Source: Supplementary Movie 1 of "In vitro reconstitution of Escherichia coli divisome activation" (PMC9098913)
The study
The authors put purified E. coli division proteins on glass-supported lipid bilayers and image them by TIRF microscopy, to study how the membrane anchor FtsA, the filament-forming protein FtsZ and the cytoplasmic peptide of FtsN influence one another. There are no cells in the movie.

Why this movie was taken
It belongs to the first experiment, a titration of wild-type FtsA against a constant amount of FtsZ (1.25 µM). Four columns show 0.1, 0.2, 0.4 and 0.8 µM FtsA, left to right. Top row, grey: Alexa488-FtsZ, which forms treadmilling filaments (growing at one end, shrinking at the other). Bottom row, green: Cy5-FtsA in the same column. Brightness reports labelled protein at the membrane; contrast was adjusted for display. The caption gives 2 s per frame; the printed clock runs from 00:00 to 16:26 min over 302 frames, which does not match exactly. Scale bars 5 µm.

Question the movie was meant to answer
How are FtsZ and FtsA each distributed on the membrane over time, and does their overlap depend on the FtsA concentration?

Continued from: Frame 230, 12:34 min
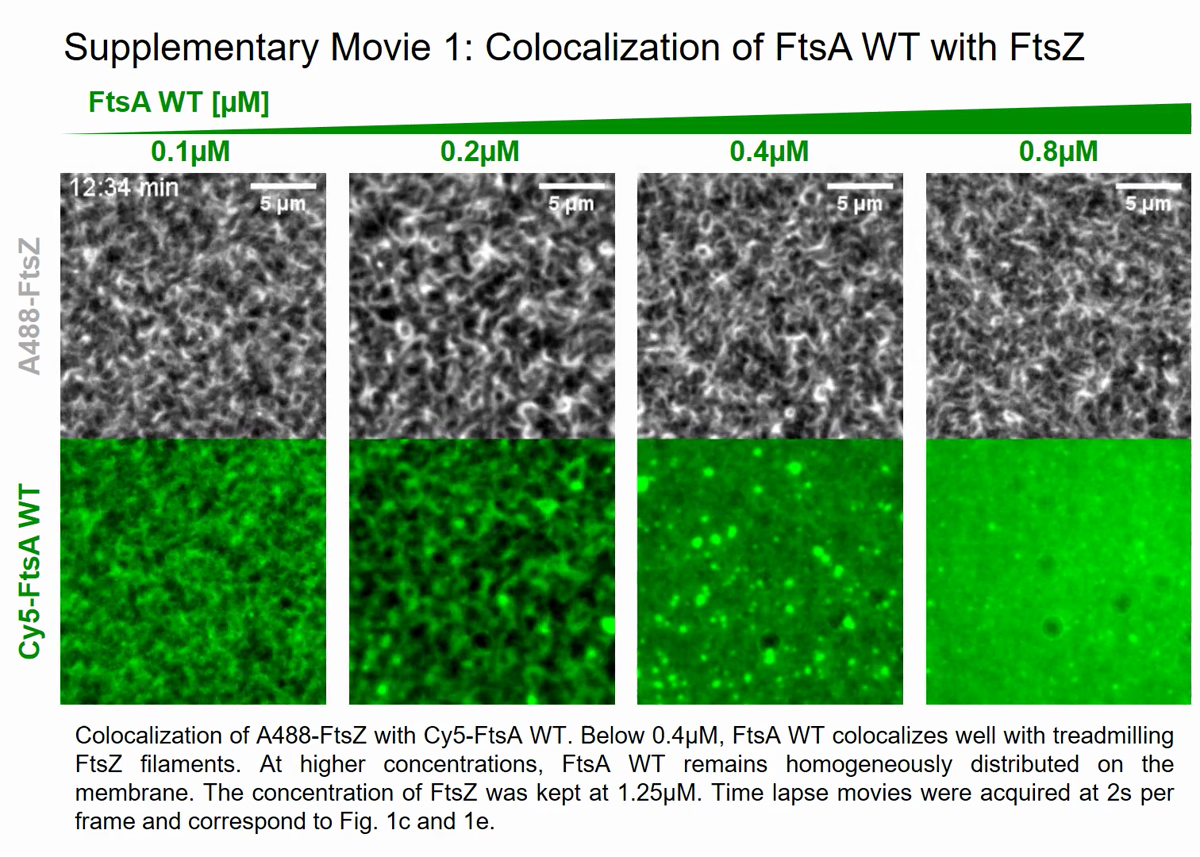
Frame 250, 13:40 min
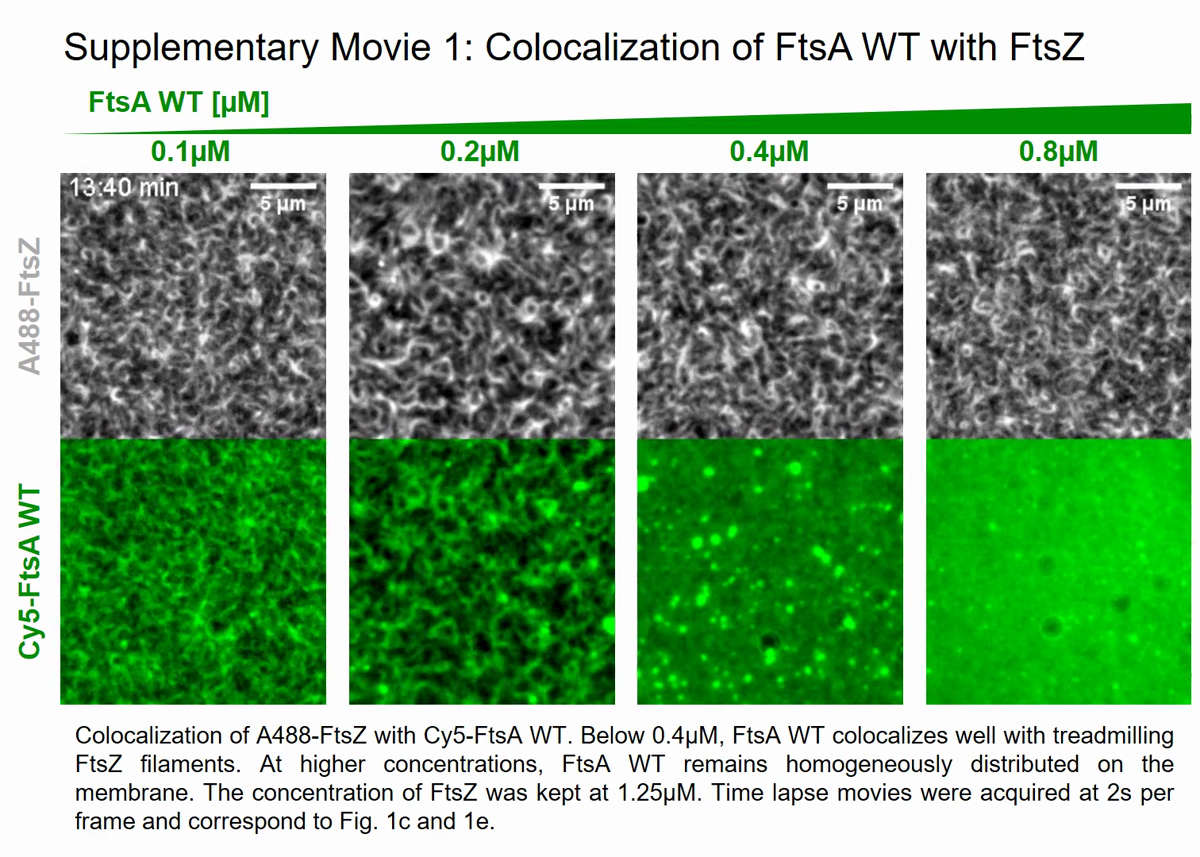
FtsZ at 0.1 µM FtsA now gives the clearest single example of the scarcest anchor following it. A slanted FtsZ bundle forms by 13:08, and a similarly slanted FtsA streak appears at the same place, still visible at 13:18. By 13:40 the bundle has largely merged into mesh and the streak is weaker, so FtsA probably binds as filaments gather and redistributes as they turn over.

At 0.2 µM, FtsA regains its thread-like mesh as focus improves. A star-like FtsZ patch holds its place throughout, and FtsA builds up in the same star shape, strongest around 13:00, so the anchor accumulates where filaments gather even without a pre-existing bright punctum. Two small FtsZ rings appear nearby by about 13:18 and last through 13:40.

At 0.4 µM, the thick curled bundle dissolves by about 12:58, but the ring that closed around 11:40 stays closed through 13:40, two minutes later. Another FtsZ ring is visible by about 13:10 and brightens by 13:40, encircling an FtsA punctum that predates it and does not change. The punctum may have helped trap the filament, though chance is possible at one site. At 0.8 µM, FtsZ fills its earlier gaps over uniform FtsA.

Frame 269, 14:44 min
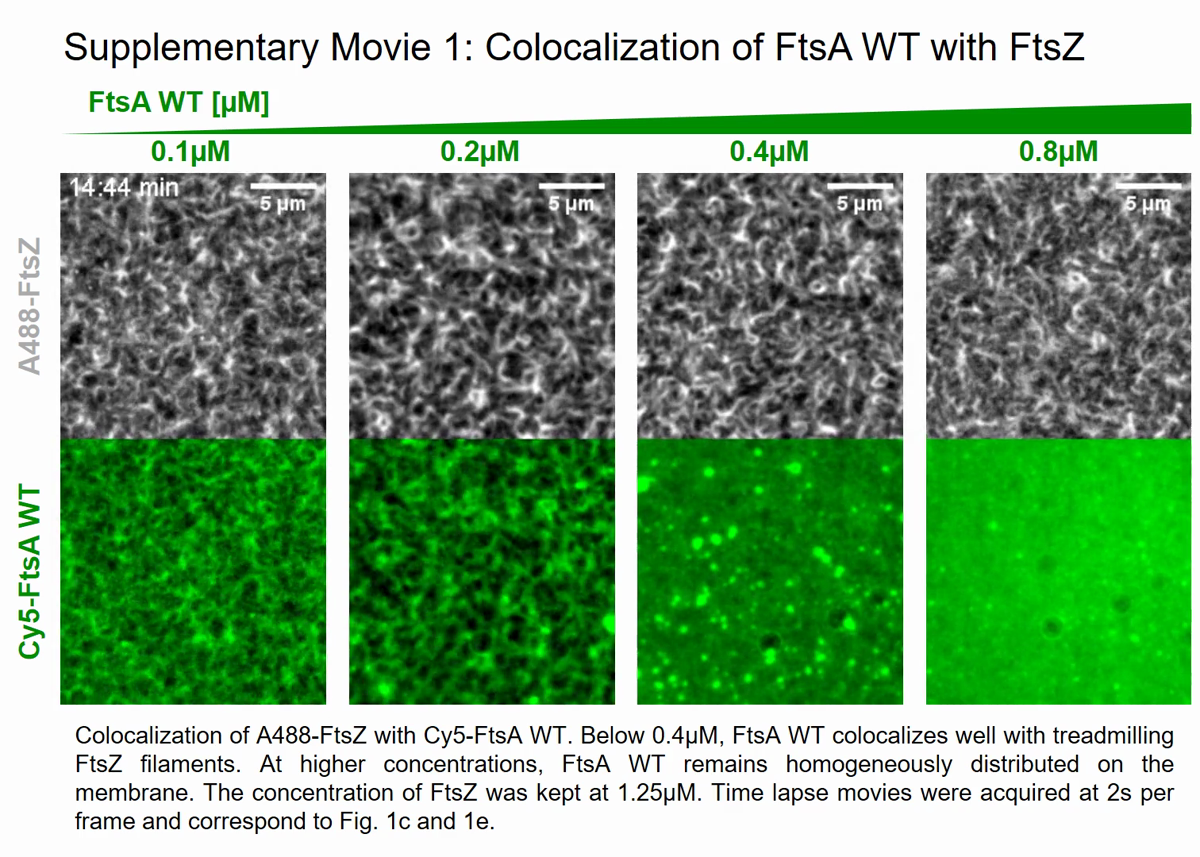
FtsA at 0.2 µM again takes the shape of individual FtsZ rings, with clear hollow centres. One small FtsZ ring, already present at 13:40, keeps its place until about 14:34, and a second, wider one forms beside it by about 13:54 and continues through 14:44. FtsA shows rings at both sites, clearest around 14:10–14:24, so scarce anchor is probably held around the closed paths by FtsZ tails, not just gathered nearby. The star-like FtsZ patch beside them opens into a curved bundle by 14:10 and is weaker and more diffuse by 14:44, with FtsA fading alongside, again more like a slowly dissolving bundle than a trapped aggregate.

At 0.1 µM, a small FtsZ ring appears around 14:21, dims briefly near 14:44 but stays in place. Brighter segments circle it in one sense at nearly 50 nm/s, as expected if it is a loop of treadmilling filaments; FtsA does not yet form a distinct ring there.

At 0.4 µM, the FtsZ ring around the FtsA punctum dims after 13:40 but is still closed at 14:44, while the punctum is unchanged, so the site continues to carry FtsZ. At 0.8 µM, compact FtsZ rings and curls, one present since about 13:58, stand over still-uniform FtsA.

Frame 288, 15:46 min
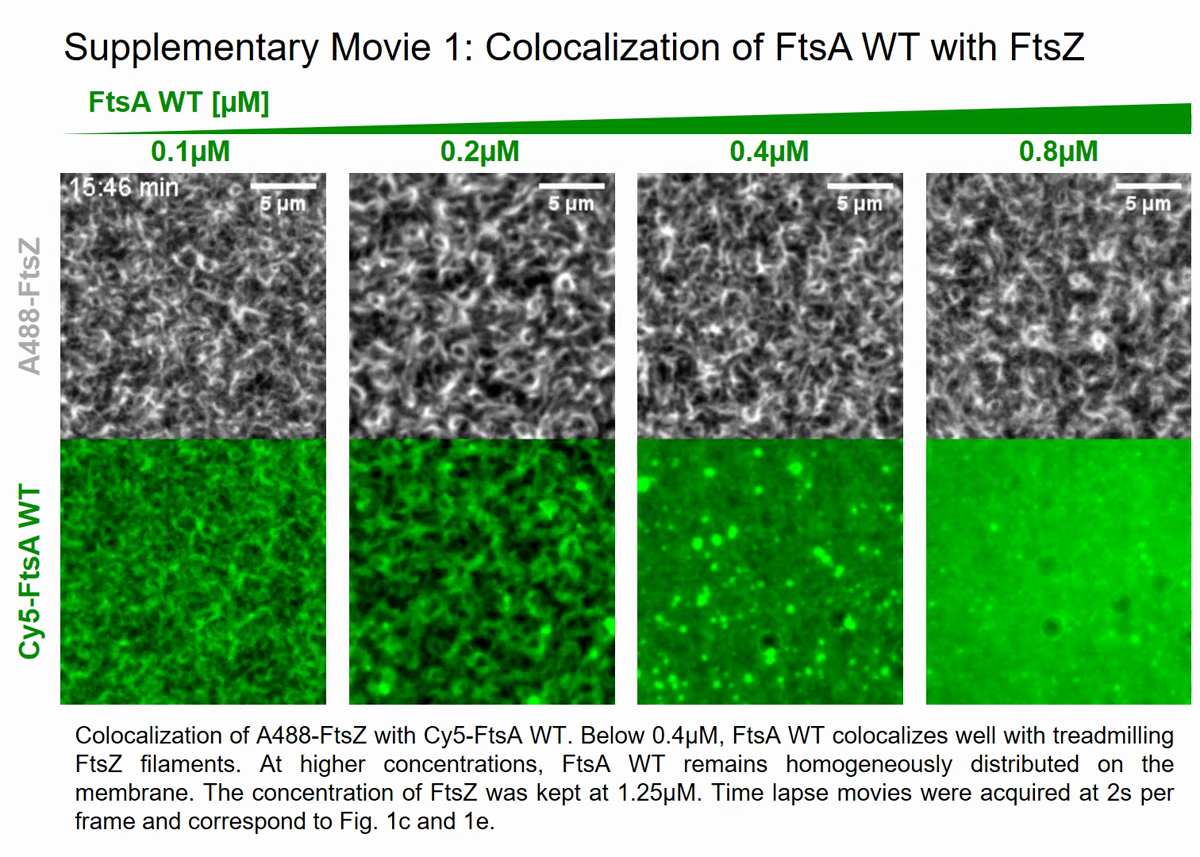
FtsZ sustains rings through this minute at every FtsA concentration, while the filaments around them are replaced. At 0.2 µM the wide ring that formed by about 13:54 lasts until roughly 15:37, and FtsA keeps a hollow ring at the same place, so FtsZ tails probably keep recapturing scarce anchor as subunits turn over. Nearby, FtsZ gathers into a branched junction by 15:16 beside a dark gap, and FtsA shows a slanted streak along it. The gap largely fills by 15:46, probably as new filaments grow in.

At 0.1 µM, the small FtsZ ring first seen around 14:21 is still present at 15:33, and from about 14:57 FtsA forms a hollow ring with it, so even the scarcest anchor is carried around a closed path. A star-like FtsZ junction forms by 15:36 and lasts to 15:46.

At 0.8 µM, two compact FtsZ rings hold their places from before 15:16 through 15:46, with a broad patch between them around 15:07–15:37. Both proteins' images look softer after 15:20, probably from focus. FtsA remains uniform there, and its layer at 0.4 µM is unchanged beneath remodelling FtsZ and the ring that still surrounds one punctum, so the concentration-dependent split persists.

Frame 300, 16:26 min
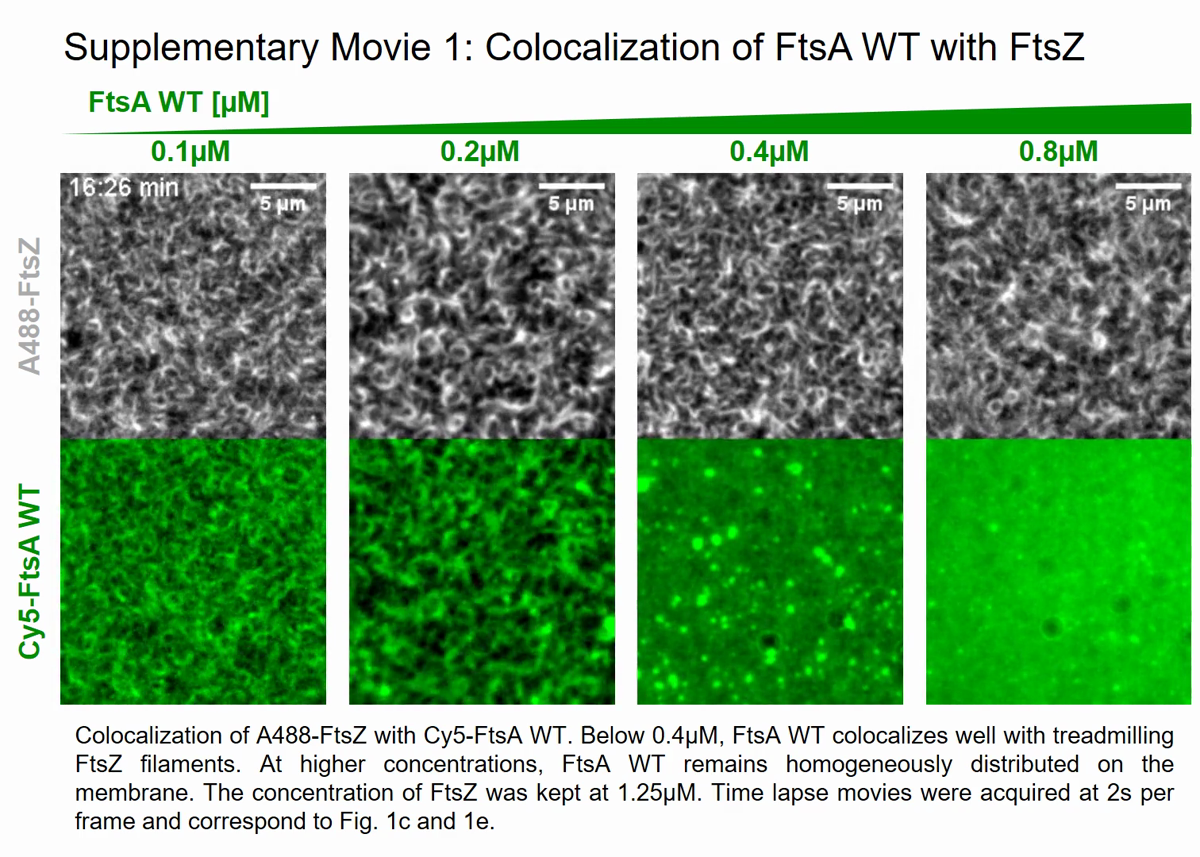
FtsZ is still turning over at the end of the movie, presumably because GTP remains available, but not everywhere at its first pace. At 0.1 µM its pattern still loses half its resemblance to itself in about 12 s, as at the start. At 0.2 µM that time has lengthened from about 16 to 26 s, although filament density is steady. GTP consumption, thicker bundles or long-lived rings could each explain this. At 0.2 µM, an arch that closed into a ring by about 15:37 lasts to 16:26, and FtsA traces the same hollow ring. At 0.4 µM, compact bright FtsZ spots around 16:00 disperse into fine mesh by 16:26. At 0.8 µM, two FtsZ curls that closed before 15:46 persist, and a star-like junction nearby lasts from about 15:53.

FtsA remains filamentous and changing at 0.1 and 0.2 µM, but looks even at 0.4 and 0.8 µM, including beneath the persistent curls. The movie therefore supports concentration-dependent overlap: scarce anchor follows FtsZ, whereas abundant anchor keeps only a trace of its pattern. Excess FtsA beyond FtsZ's binding sites, or FtsA self-association, could both explain this; these images alone cannot separate them. Some FtsA must still hold FtsZ at the membrane, hidden within the even layer.

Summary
FtsZ polymerises into GTP-dependent filaments that reach the membrane through FtsA, which binds FtsZ's tail and inserts a helix into lipid. Both proteins are already assembled at 00:00, so initial recruitment is not shown. For 16 minutes FtsZ replaces its filaments at every FtsA concentration at steady density. Its pattern loses half its resemblance to itself in about 12 s at 0.1 µM and roughly 15–20 s elsewhere at first, slowing later at 0.2 and 0.8 µM (blur near the end may add to this at 0.8 µM). Treadmilling is visible in rings: in 13 of 14 followed, bright segments circle in the same sense, mostly at about 20–45 nm/s. These rings, about 0.6–1.2 µm across, often last one to three minutes, outliving many rounds of filament exchange. Bundles are briefer, gathering at 0.4 µM around 02:00–02:38 and 06:22–06:52. FtsA at 0.1 and 0.2 µM forms a filamentous pattern that rearranges with FtsZ, probably by repeated rebinding. At 0.4 and 0.8 µM it looks like an even layer with fixed puncta, while still presumably anchoring FtsZ. Blur at 0.2 µM, notably near 07:48, is probably focus drift.

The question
FtsZ remains a changing filament network in all columns, whereas FtsA's distribution depends on its concentration. At 0.1 and 0.2 µM, FtsA follows FtsZ place by place throughout (correlation about 0.8, allowing for a constant channel offset of about 0.5 µm at 0.2 µM). From the sparsest to the densest FtsZ, displayed FtsA swings from about 25–30% below its mean to 40–45% above it. Examples are rings at 03:15 and 14:10–14:24 and a strand at 10:42 (0.2 µM), and a bundle at 13:08–13:18 and a ring at 14:57–15:33 (0.1 µM). At 0.4 µM the swing is only about −3 to +5%, and at 0.8 µM about −1 to +2%. Overlap is therefore nearly, not wholly, lost. Contrast was adjusted, each condition is one field, and dye leakage could add to the weakest signals. On cause, the companion Supplementary Movie 3 helps: FtsA R286W, a mutant that rarely forms FtsA minirings [PMC5508204], still swings from about −30 to +40% at 0.8 µM. Excess anchor alone is therefore not enough, and self-association of wild-type FtsA probably contributes. Density can matter too: in Supplementary Movie 14, His-tagged FtsA loses its overlap as its anchoring lipid increases.

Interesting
FtsZ closes into rotating rings even over nearly featureless FtsA (0.8 µM, 04:20–05:20 and 11:26). FtsZ's own curvature probably suffices: membrane-targeted FtsZ without FtsA also forms rotating rings, at about 34 nm/s [PMC5979038], and so does FtsZ held by sparse ZipA [PMC6016244]. I am fairly sure. Test: compare ring size, speed and lifetime across FtsA, ZipA and membrane-targeted FtsZ at matched density.

FtsZ turnover slows at 0.2 and 0.8 µM but not 0.1 µM. GTP depletion alone would be expected to slow every column, unless reactions started at different times. Moderate confidence, since bundle thickness and focus also affect the measure. Test: add fresh GTP late and follow single FtsZ subunits.

FtsZ is on average denser at FtsA puncta: about 40% of those at 0.2 and 0.4 µM exceed nearly all random sites, although the largest at 0.4 µM excludes FtsZ from its centre. Clustered FtsA might capture filaments, or membrane defects might steer them. Moderate confidence in the enrichment, low in the cause. Test: add a lipid dye and bleach the puncta to measure FtsA exchange.

